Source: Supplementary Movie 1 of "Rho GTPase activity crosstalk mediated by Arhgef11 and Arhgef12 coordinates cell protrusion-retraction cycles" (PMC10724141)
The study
The authors combine rapid perturbation of the Rho GTPases Rac1, Cdc42 and RhoA with live imaging in cultured mammalian cells, to ask how these regulators of the cytoskeleton influence each other and cell shape.

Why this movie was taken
It is a basic test of the perturbation tool. Neuro-2a neuroblastoma cells express a constitutively active GTPase mutant lacking its membrane anchor. Adding a chemical dimerizer (SLF'-TMP) is designed to bring it from the cytosol to the plasma membrane; a later competitor (TMP) is designed to undo this. Three panels, left to right, labelled Rac1, Cdc42 and RhoA, show different cells. The greyscale signal is mCherry-actin, seen by TIRF microscopy, which lights only the part of the cell close to the glass. One frame every 30 s; the printed clock runs from -15.0 to 59.5 min, with zero presumably at dimerizer addition. The label "+competitor" marks the competitor period. No scale bar is visible in the frames supplied.

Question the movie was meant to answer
Does cell shape or actin organisation change when each GTPase is targeted to the membrane, and what happens after the competitor is added?

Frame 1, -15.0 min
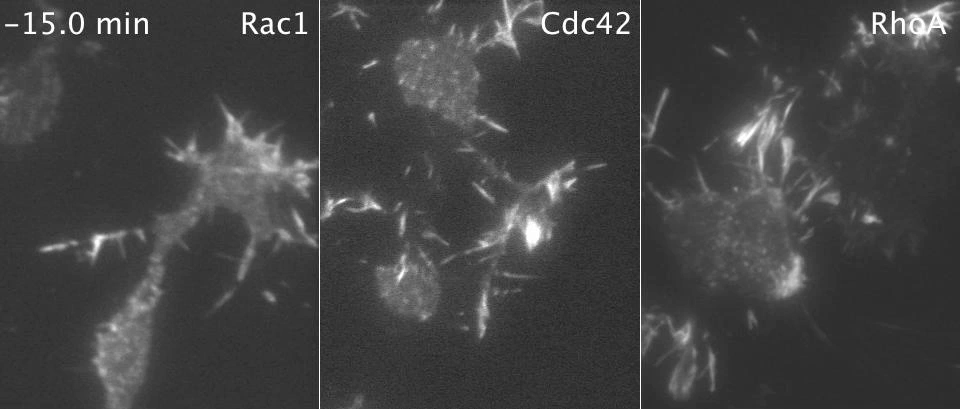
Neuro-2a cells shape themselves by assembling and contracting actin at the plasma membrane, and Rho GTPases direct where this happens. In many other cells, active Rac1 drives Arp2/3-branched networks and lamellipodia, Cdc42 promotes filopodia and also branched actin, and RhoA, through formins and ROCK, builds contractile actomyosin bundles. Each normally needs its lipid anchor to work at the membrane. The mutants here are locked active but lack that anchor, so they should stay in the cytosol, largely cut off from membrane-based signalling, until the dimerizer carries them there.

Fifteen minutes before that step, the cells rest on sparse, bundle-rich contacts with the glass. In the Rac1 panel, a cell body extends a process that widens into a spread end edged with actin spikes, with no broad smooth lamellipodium. In the Cdc42 panel, rounded, speckled adherent patches lie among short, straight actin bundles, probably filopodia or retraction fibres touching the glass; bundles that look isolated may join cells above the TIRF layer. The RhoA-panel cell has a broad, speckled base with thick bundles along one side and a dense actin patch at its edge. The three cells thus start from different shapes, so each must serve as its own baseline.

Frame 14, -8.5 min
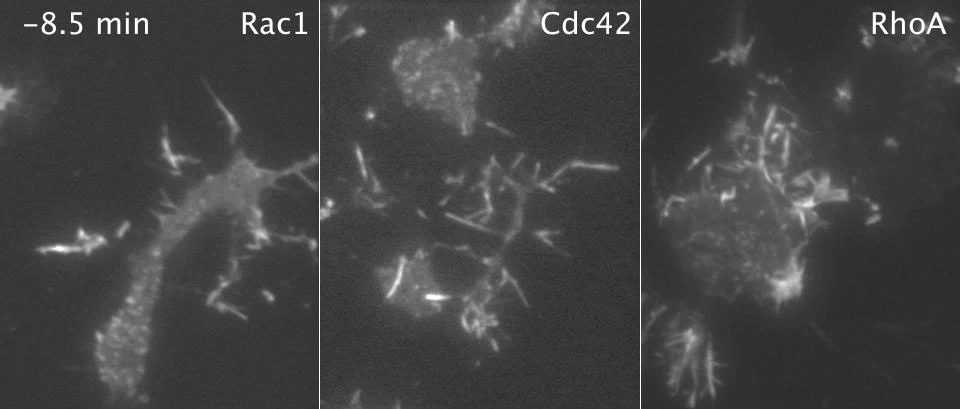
Before any dimerizer is added, the cells are already rebuilding their actin continuously, probably through endogenous GTPase activity, so baseline motility is high. In the Rac1 panel, the spread end of the process draws in from a spiky fan to a narrow hub with a few thin extensions. One side branch briefly forks at its tip, then thins and appears as separate segments, either because it is retracting or because parts have lifted out of the TIRF layer. Meanwhile the neck toward the cell body broadens, perhaps as cytoplasm and membrane shift back from the shrinking end.

In the Cdc42 panel, the dense actin focus disperses within about a minute, and the branch becomes a thin shaft bearing changing, filopodia-like bundles. This turnover makes purely passive retraction fibres less likely. The RhoA-panel cell keeps its broad base and edge patch while its peripheral bundles rearrange into a criss-cross cluster. Later bundle turnover or modest retraction alone therefore cannot be credited to the recruited GTPases.

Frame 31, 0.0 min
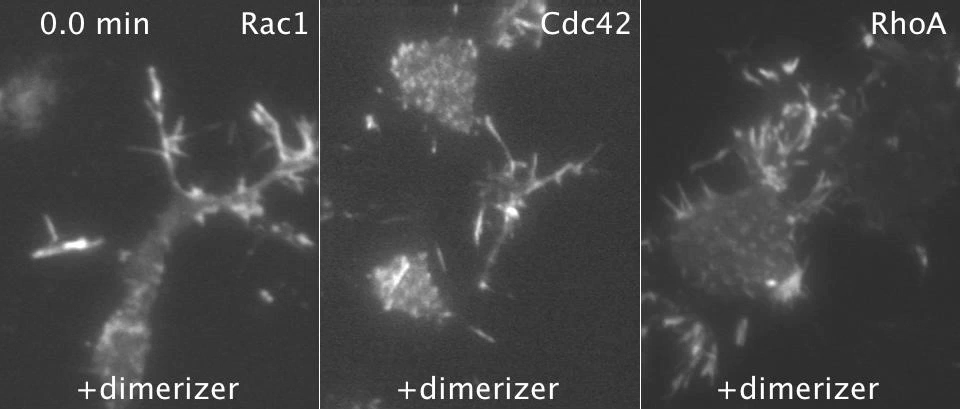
The Rac1-panel cell spends the rest of the baseline remodelling its process by itself. Its side branch disappears from the TIRF layer by -5.5 min, while two other branches build spiky, growth-cone-like actin fans. These fans form before recruitment, so fan formation alone cannot be credited to Rac1.

All three cells then jump in a single half-minute step, between -0.5 and 0.0 min, as the dimerizer label appears. The Rac1-panel cell's spikes gather into narrower, forked branches, and dense actin knobs edge its hub. The Cdc42-panel cell loses most of its scattered bundles from the TIRF layer, its branch gathers around a dense focus, and its adherent patches become more speckled. The RhoA-panel cell's neighbouring bundles also rearrange more in this step than in any other half-minute, although its base and edge patch stay. A shared jump in cells carrying different GTPases is more simply explained by the addition itself, a pause in recording or a slight focus change than by recruitment. The RhoA cell shows no contraction yet.

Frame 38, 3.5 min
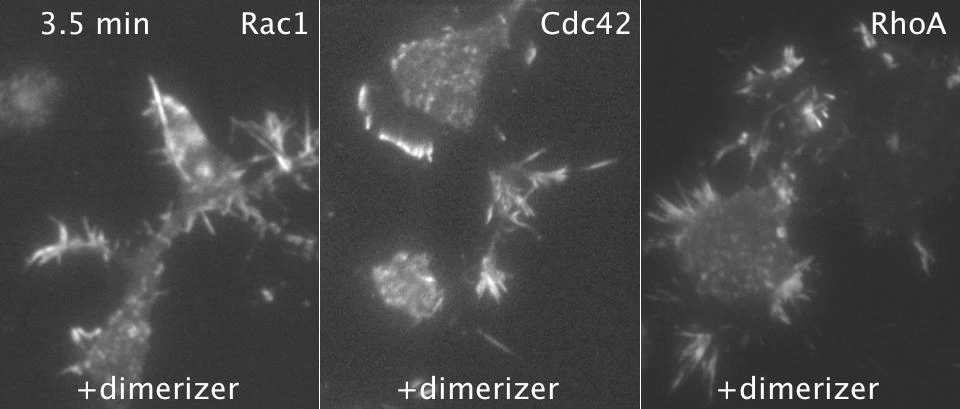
The Rac1 and Cdc42 cells now switch to building broader, actin-rich protrusions, with the clearest changes starting about 2 min after the dimerizer. In the Rac1 panel, a thin branch widens from its base until a sheet fills the space beside its straight bundle by 3.5 min. Recruited Rac1 is probably driving branched assembly through WAVE and Arp2/3, although fine spikes also multiply along the hub.

Around the upper Cdc42-panel patch, a dense actin band appears by 2.0 min, then extends as a curved front separated from the patch. This resembles a lamellipodial edge; the dark gap may be actin-poor or lifted from the glass. The branch tip also opens into a spiky fan, so Cdc42 is not producing filopodia alone.

The RhoA-panel cell's neighbouring bundle cluster thins while its base gains a fringe of radial spikes. Formin-driven assembly or retraction fibres could explain this, but clear contraction is still absent.

This later onset weakens the case that the changes at 0.0 min reflected recruitment.

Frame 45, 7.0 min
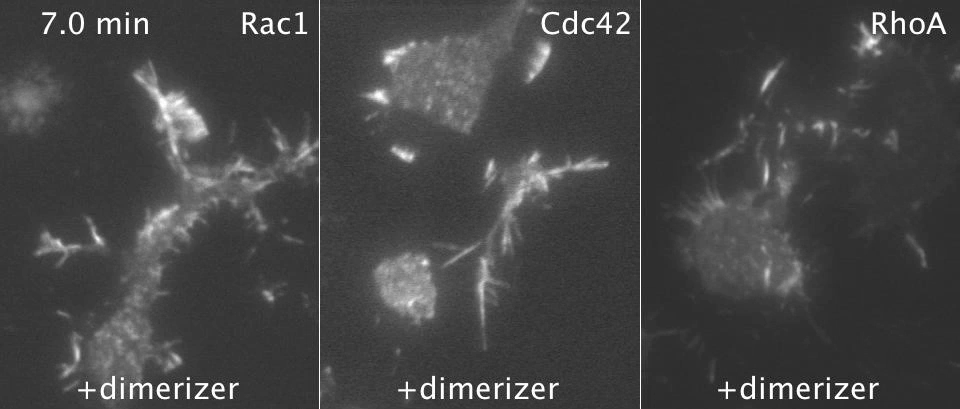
The Rac1 and Cdc42 cells are building short-lived, mobile protrusions rather than spreading steadily. In the Rac1 panel, ribbed sheets flank the straight bundle by 4.5-5.0 min. One side then collapses, and by 7.0 min a compact sheet remains toward the branch tip with its base emptied. This resembles an actin wave, perhaps branched assembly ahead with disassembly or lifting behind. Meanwhile the neighbouring fan narrows and actin gathers along the neck.

The Cdc42-panel cell's curved front breaks into ribbed segments and largely fades by 6.5 min, while a second fan grows on the patch's opposite side and persists. Its branch instead lengthens straight bundles, one reaching toward the lower patch, so sheet-like and filopodia-like assembly coexist.

The RhoA-panel cell starts to contract: the lower bundle cluster fades after 5.0 min, the radial fringe shortens, and by 7.0 min its base has lost roughly a quarter of its baseline area. The base does not dim as it shrinks, so fading focus is unlikely. Recruited RhoA is probably raising ROCK-driven actomyosin tension, though loss of adhesion could contribute.

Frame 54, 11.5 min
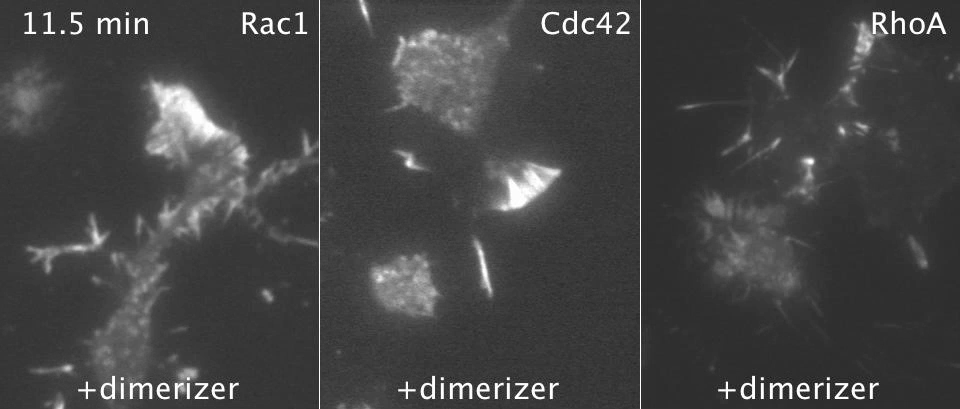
The RhoA cell now contracts sharply. Its fringed flank withdraws between 7.0 and 9.5 min, and by about 10 min the base covers a little under half its baseline area, with a brighter, more compact interior. The edge patch is lost, and bundles around the base thin out, leaving radial streaks. ROCK-driven actomyosin tension is the likely cause: in other work, Neuro-2a cells round up within minutes when Rho signalling rises, and blocking myosin II prevents it (PMC4179426). Loosened adhesion may help.

The Rac1 and Cdc42 cells do the opposite, concentrating actin assembly into lasting terminal sheets. The Rac1-panel cell widens its compact sheet across both sides of the straight bundle by 9.0 min, then merges it with the hub into a broad lamellipodium-like end by 11.5 min. This favours sustained branched assembly, probably via WAVE and Arp2/3, and revises my "short-lived" reading.

In the Cdc42 panel, the branch tip splays several bundles from one straight bundle at 8.0 min, and actin fills between them within 30 s, so filopodia-like bundles and branched networks probably cooperate in the fan. Behind it, the shaft leaves the TIRF layer between 9.0 and 11.0 min, and the fan beside the upper patch, which I called persistent, fades too.

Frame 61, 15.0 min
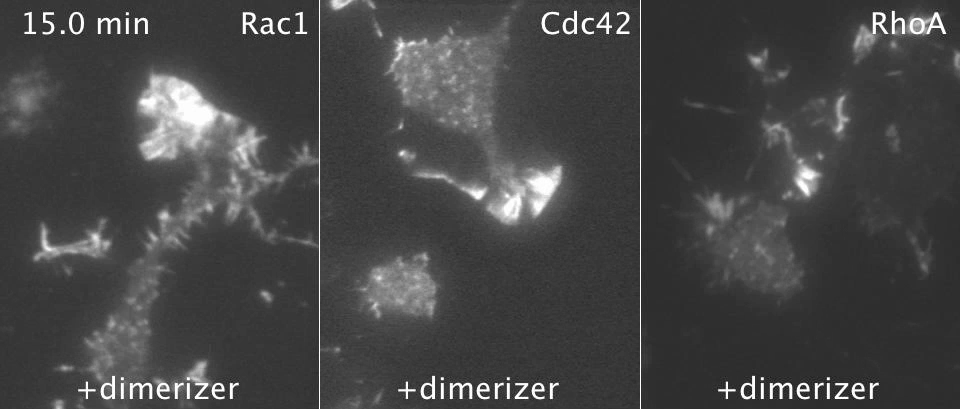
The Rac1 cell sustains its terminal lamellipodium by continually renewing it. One lobe shrinks by 13.0 min and regrows as a rounded, ribbed sheet by 14.0 min, suggesting local cycles of branched assembly and collapse. The hub's smaller sheet instead breaks into spikes, so the two regions did not stay merged as I described.

The Cdc42 cell sweeps its fan sideways: a straight bundle meets the fan's edge at 12.0 min, shortens and disappears as the sheet takes its place. The curved front then splits into two ribbed lobes by 15.0 min, while a thin process newly links it to a nearby actin cluster. From 12.0 min a tapered, speckled neck joins the upper patch to the fan, on the side away from the vanished shaft, so membrane there has probably settled onto the glass.

The RhoA cell stays contracted: its base regains a compact, speckled form but covers only a little over half its baseline area, as expected if tension is held while the mutant remains at the membrane. A small, stalked fan appears nearby by 14.0 min, perhaps reflecting endogenous Rac1 or Cdc42, although its parent cell is uncertain.

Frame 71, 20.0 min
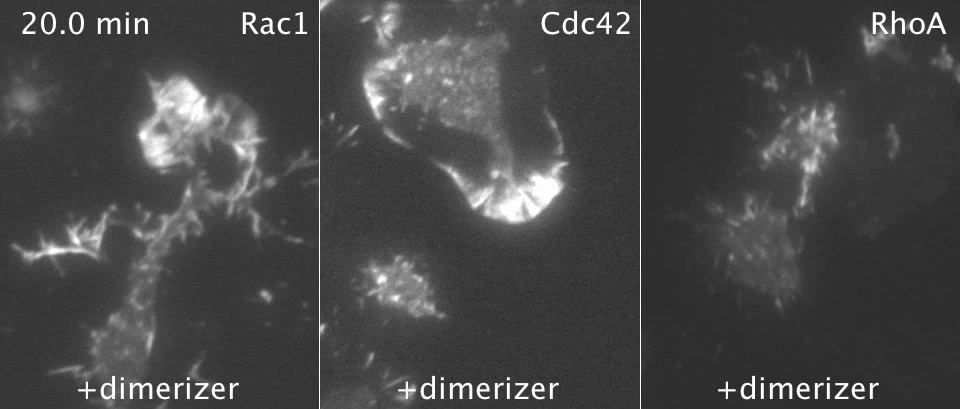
The Cdc42 cell is extending a long, connected leading edge while its terminal fan keeps renewing. The fan's two lobes fuse by 16.5 min, one hollows into an actin-rimmed ring by 17.5 min, and the fan largely refills by 18.5 min before a smaller hollow opens at 19.0 min. Between 19.0 and 20.0 min it broadens, while thin actin arcs nearly join it to a new curved front beside the upper patch. This strongly suggests one cell, with concave, probably tension-bearing edges between adherent regions and much of the membrane between them arched above the TIRF layer.

The Rac1 cell keeps its lobed lamellipodium but opens actin-poor holes in it, and regrows a second sheet with a curved front by 20.0 min. Local assembly and clearance fit Arp2/3-driven waves. The separate bundle beside its neck becomes a longer, spiky branch.

The RhoA cell holds its contracted base at roughly half the baseline area, without re-spreading, so any tension that shrank it appears to be sustained. The nearby fan breaks into bundles by 17.5 min, then forms a dense spiky cluster, so no lasting lamellipodium develops there.

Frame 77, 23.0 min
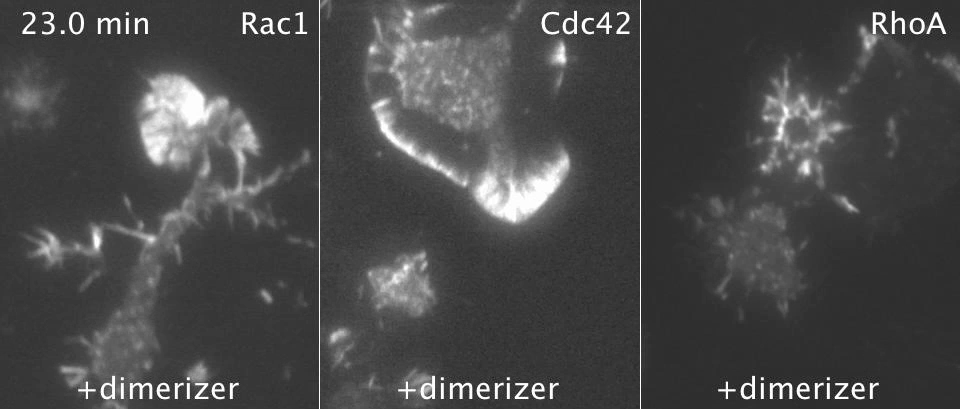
The Cdc42 cell now connects actin assembly along much of its margin, supporting the one-cell reading. By 21.0-21.5 min a nearly continuous rim runs from beside the upper patch through the terminal fan and up the opposite flank. That flank largely fades at 22.0 min, while the other thickens into a band and the fan fills in its actin-poor gap. The thickening flank suggests active, probably Arp2/3-dependent assembly, so tension alone no longer explains these edges.

The Rac1 cell refills the holes in its lamellipodium, making a rounded, ribbed sheet. Its second sheet collapses into bundles by 21.0 min, then regrows as a small fan by 23.0 min. The side branch shortens, then regains a thin link to the neck, so its isolation probably reflected thinning or lifting.

In the RhoA panel, the nearby spiky cluster reorganises by 22.0-23.0 min into an actin-poor centre ringed by radial bundles. Formin-built bundles with myosin tension could produce this, though which cell owns the cluster is unclear. The larger base stays contracted at about half its baseline area.

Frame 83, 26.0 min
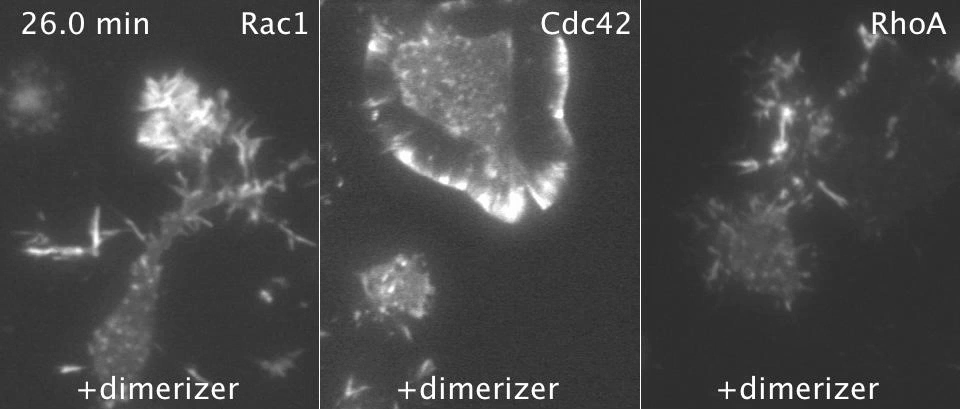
The Cdc42 cell briefly completes its leading edge, then starts taking it apart. Its thick flank fuses with the terminal fan by 24.0 min. The opposite flank grows down to meet the fan by 24.5 min, so actin rims nearly the whole lower margin. Within 30 s the first flank breaks near the upper patch into spikes, and by 26.0 min the rim is beaded and the fan notched. Assembly thus probably travels along the margin, with local disassembly or lifting close behind. The speckled base now tapers into the fan, further supporting one cell.

The Rac1 cell's lamellipodium loses its smooth, ribbed form from 24.0 min and becomes a compact tangle of short bundles, perhaps ruffling or collapsing. "Sustained" therefore described its location better than its structure. The side branch's spiky end condenses into straight bundles.

In the RhoA panel, the radial ring collapses by 24.0 min into a dense streak, then a short bundle, perhaps under myosin tension. The base gains spikes but remains contracted at a little over half its baseline area, so protrusion at its edge is not yet winning ground.

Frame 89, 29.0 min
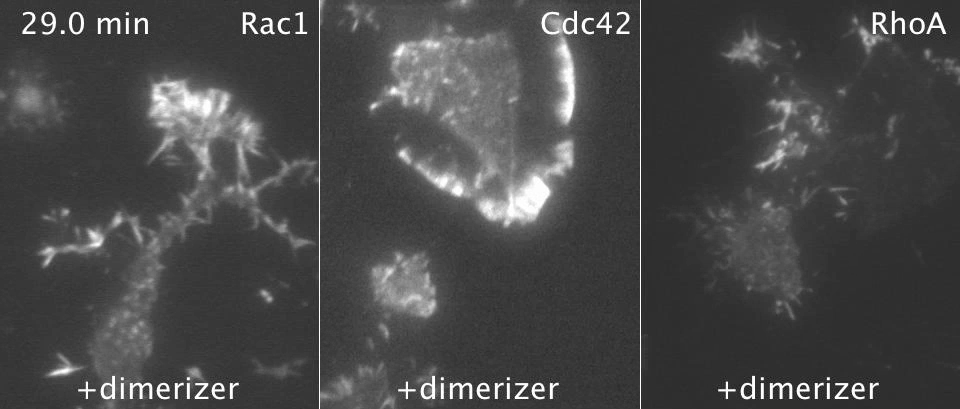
The Cdc42 cell keeps taking apart and rebuilding stretches of its leading edge, so the loss I described at 26.0 min was one phase of a local cycle. The terminal fan closes its notch by 27.0 min, just as the opposite flank separates from it. The first flank then breaks into isolated foci by 28.0 min, but these spread and rejoin as a ribbed band by 29.0 min. Meanwhile the detached flank thickens, and the fan sends a lobe back toward it. Neighbouring segments are thus out of step, which fits excitable Arp2/3-driven assembly with delayed inhibition better than cell-wide retraction. The speckled base also fills more of the wedge leading into the fan, probably as membrane settles closer to the glass.

The Rac1 cell opens its tangle into two lobes, then a row of parallel bundles, and regains a ribbed end by 29.0 min, favouring ruffling over permanent collapse. Its side branch relinks to the neck.

In the RhoA panel, the dense streak loosens into branched bundles and a star-shaped cluster forms by 29.0 min, while the base stays contracted at about half its baseline area, some 20 min after it shrank.

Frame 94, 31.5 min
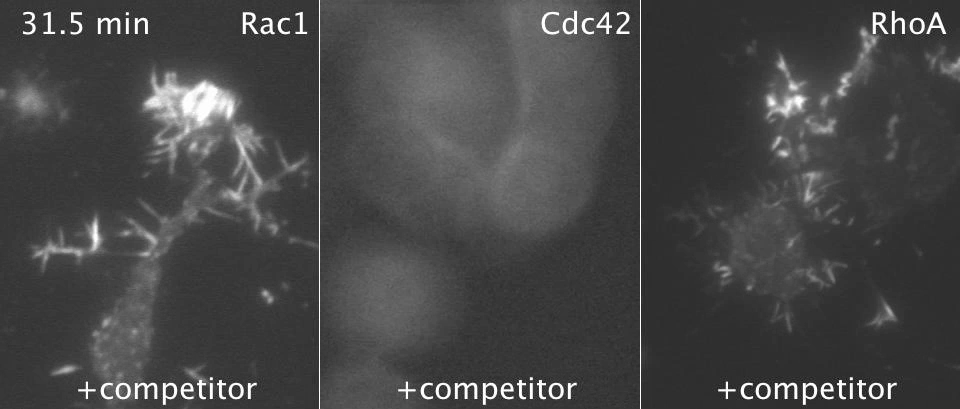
The cells keep their recruited-state actin largely in place as TMP arrives at 30.0 min, with no clear reversal yet. TMP should compete for the dimerizer's binding site, but mutant release and actin disassembly may each take time.

The Cdc42 cell still assembles a dense rim through 31.0 min. The lower flank joins the fan at 29.5 min, then separates by 30.0 min and narrows into a smooth band, while the opposite flank nearly reconnects. The gap opens as the label changes and resembles earlier cycles, so it cannot be credited to TMP. At 31.5 min this panel is out of focus, so the rim's disappearance is not retraction.

The Rac1 cell's ribbed end becomes a dense core bristling with straight bundles, and its side branch grows spikier. Falling branched assembly could expose bundles, but earlier ruffling looked similar.

The RhoA cell gains radial bundles and tufts around its base from 30.0 min, but the flank that withdrew earlier has not moved and the base is still contracted. Its nearby star-shaped cluster breaks up, and a small spiky fan appears beyond the base. The new tufts may be early protrusion as RhoA begins to leave the membrane.

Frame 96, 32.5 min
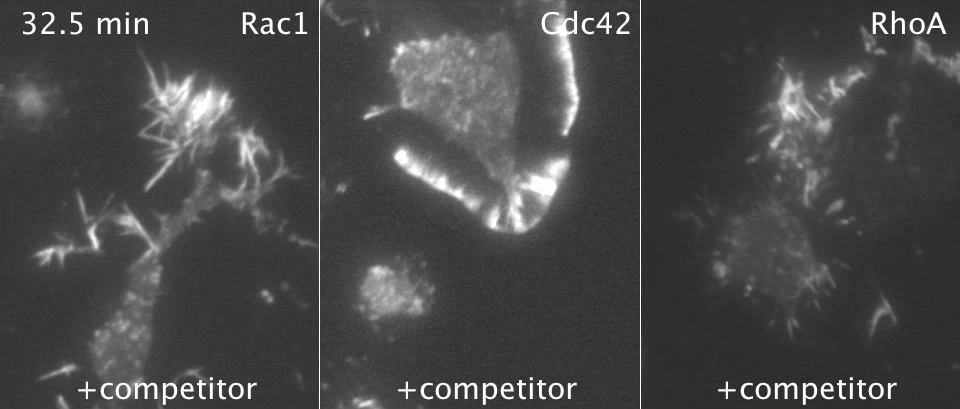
The Cdc42 cell is still driving vigorous actin assembly about 2.5 min after TMP, so any release of the mutant has not yet shut down its leading edge. With focus restored at 32.0 min, its terminal fan is reduced to a few bundles and a dense wedge. Within 30 s actin fills in around the bundles, restoring a ribbed, curved front, and the lower flank lengthens to rejoin it. Meanwhile the thin link to the opposite flank breaks. This matches the earlier out-of-step cycles, though incomplete refocusing could exaggerate the refilling.

The Rac1 cell loosens its dense terminal core into longer, splayed straight bundles, without regrowing a ribbed sheet. Declining branched assembly as Rac1 leaves the membrane could do this, but the cell made a similar tangle before TMP.

The RhoA cell's base is still contracted, at roughly 60-70% of its baseline area, and only slightly larger than before TMP, as some of its fringe spikes fade. The nearby bundle cluster fills with short bundles and speckles. Relaxation has not clearly begun.

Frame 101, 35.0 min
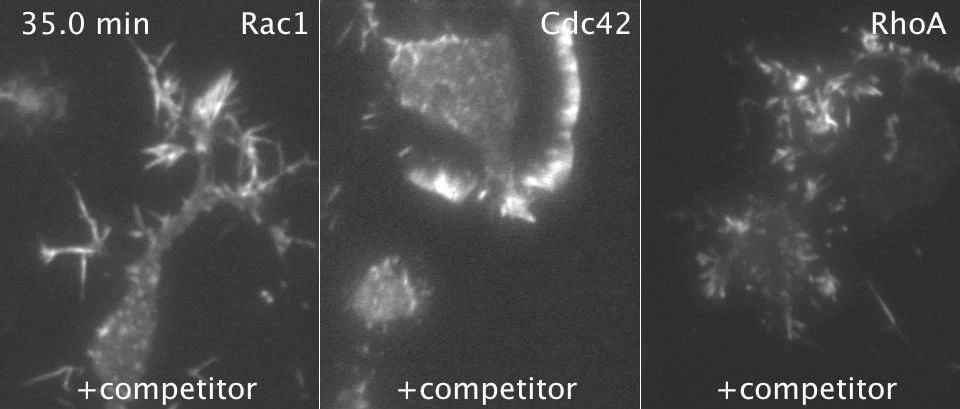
The RhoA cell begins to relax, three to five minutes after TMP. The flank that withdrew under dimerizer starts to re-advance at 33.0 min, first as short, branched actin tufts, which then sprout around the rest of the base, and by 35.0 min it has recovered roughly half the lost ground. Falling RhoA tension would let endogenous Rac1 or Cdc42 push the edge out again. The small fan nearby narrows to a single straight bundle.

The Cdc42 cell shifts actin assembly from its tip to its flanks instead of shutting it down. The terminal fan's smooth front frays by 33.0 min and shrinks to a spiky tuft, while the opposite flank grows down, joins the fan's remaining side by about 34.0 min and thickens. The lower flank detaches, sends lobes back toward the tip, then separates again as a shorter, clumped segment. Cdc42 loss could be weakening the tip, but the growing flank fits continued local cycling better.

The Rac1 cell splits its terminal tangle into separate forked and tufted branches, and its detached side branch grows longer straight bundles. Still without a ribbed sheet, it increasingly resembles its spiky baseline, as expected if branched assembly is declining, though earlier cycles prevent certainty.

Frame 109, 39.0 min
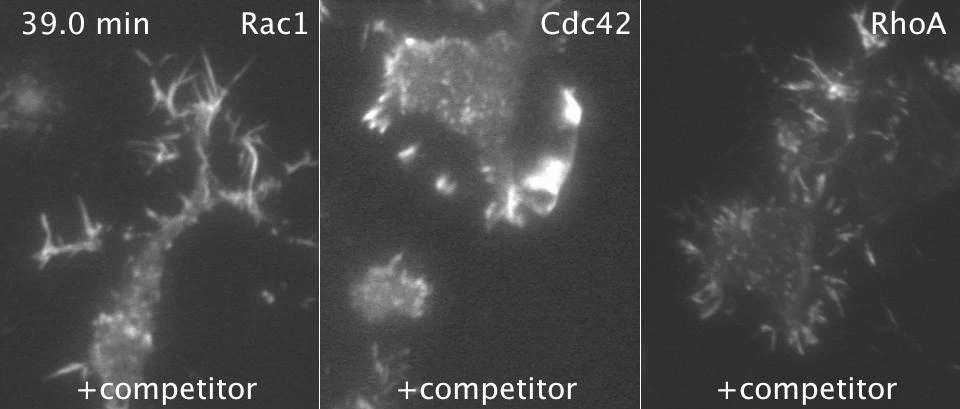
Nine minutes after TMP, the Cdc42 cell is losing its continuous leading edge, the best sign so far that recruited Cdc42 is letting go. The opposite flank breaks from the tip and rejoins it by 36.5 min, but it shortens from its upper end and splits into two dense clumps by 38.5 min, joined only by a thin arc, probably membrane edge with little new branched actin. The lower flank shrinks to a focus, briefly reforms as a thin chain, then fragments again. Because no neighbouring stretch rebuilds a broad band this time, I now favour continued cycling less than at 35.0 min, though spikes do sprout beside the upper patch.

The Rac1 cell unpacks its last dense tuft into long straight bundles by 36.5 min and still rebuilds no sheet, strengthening the case for declining branched assembly.

The RhoA cell keeps re-spreading: its base grows to about 80-100% of its baseline area by 39.0 min, and dims as it does, as a flattening, less tensed cell might. Short radial spikes replace its tufts around most of the margin. Recovery this soon after TMP fits release of RhoA-driven tension.

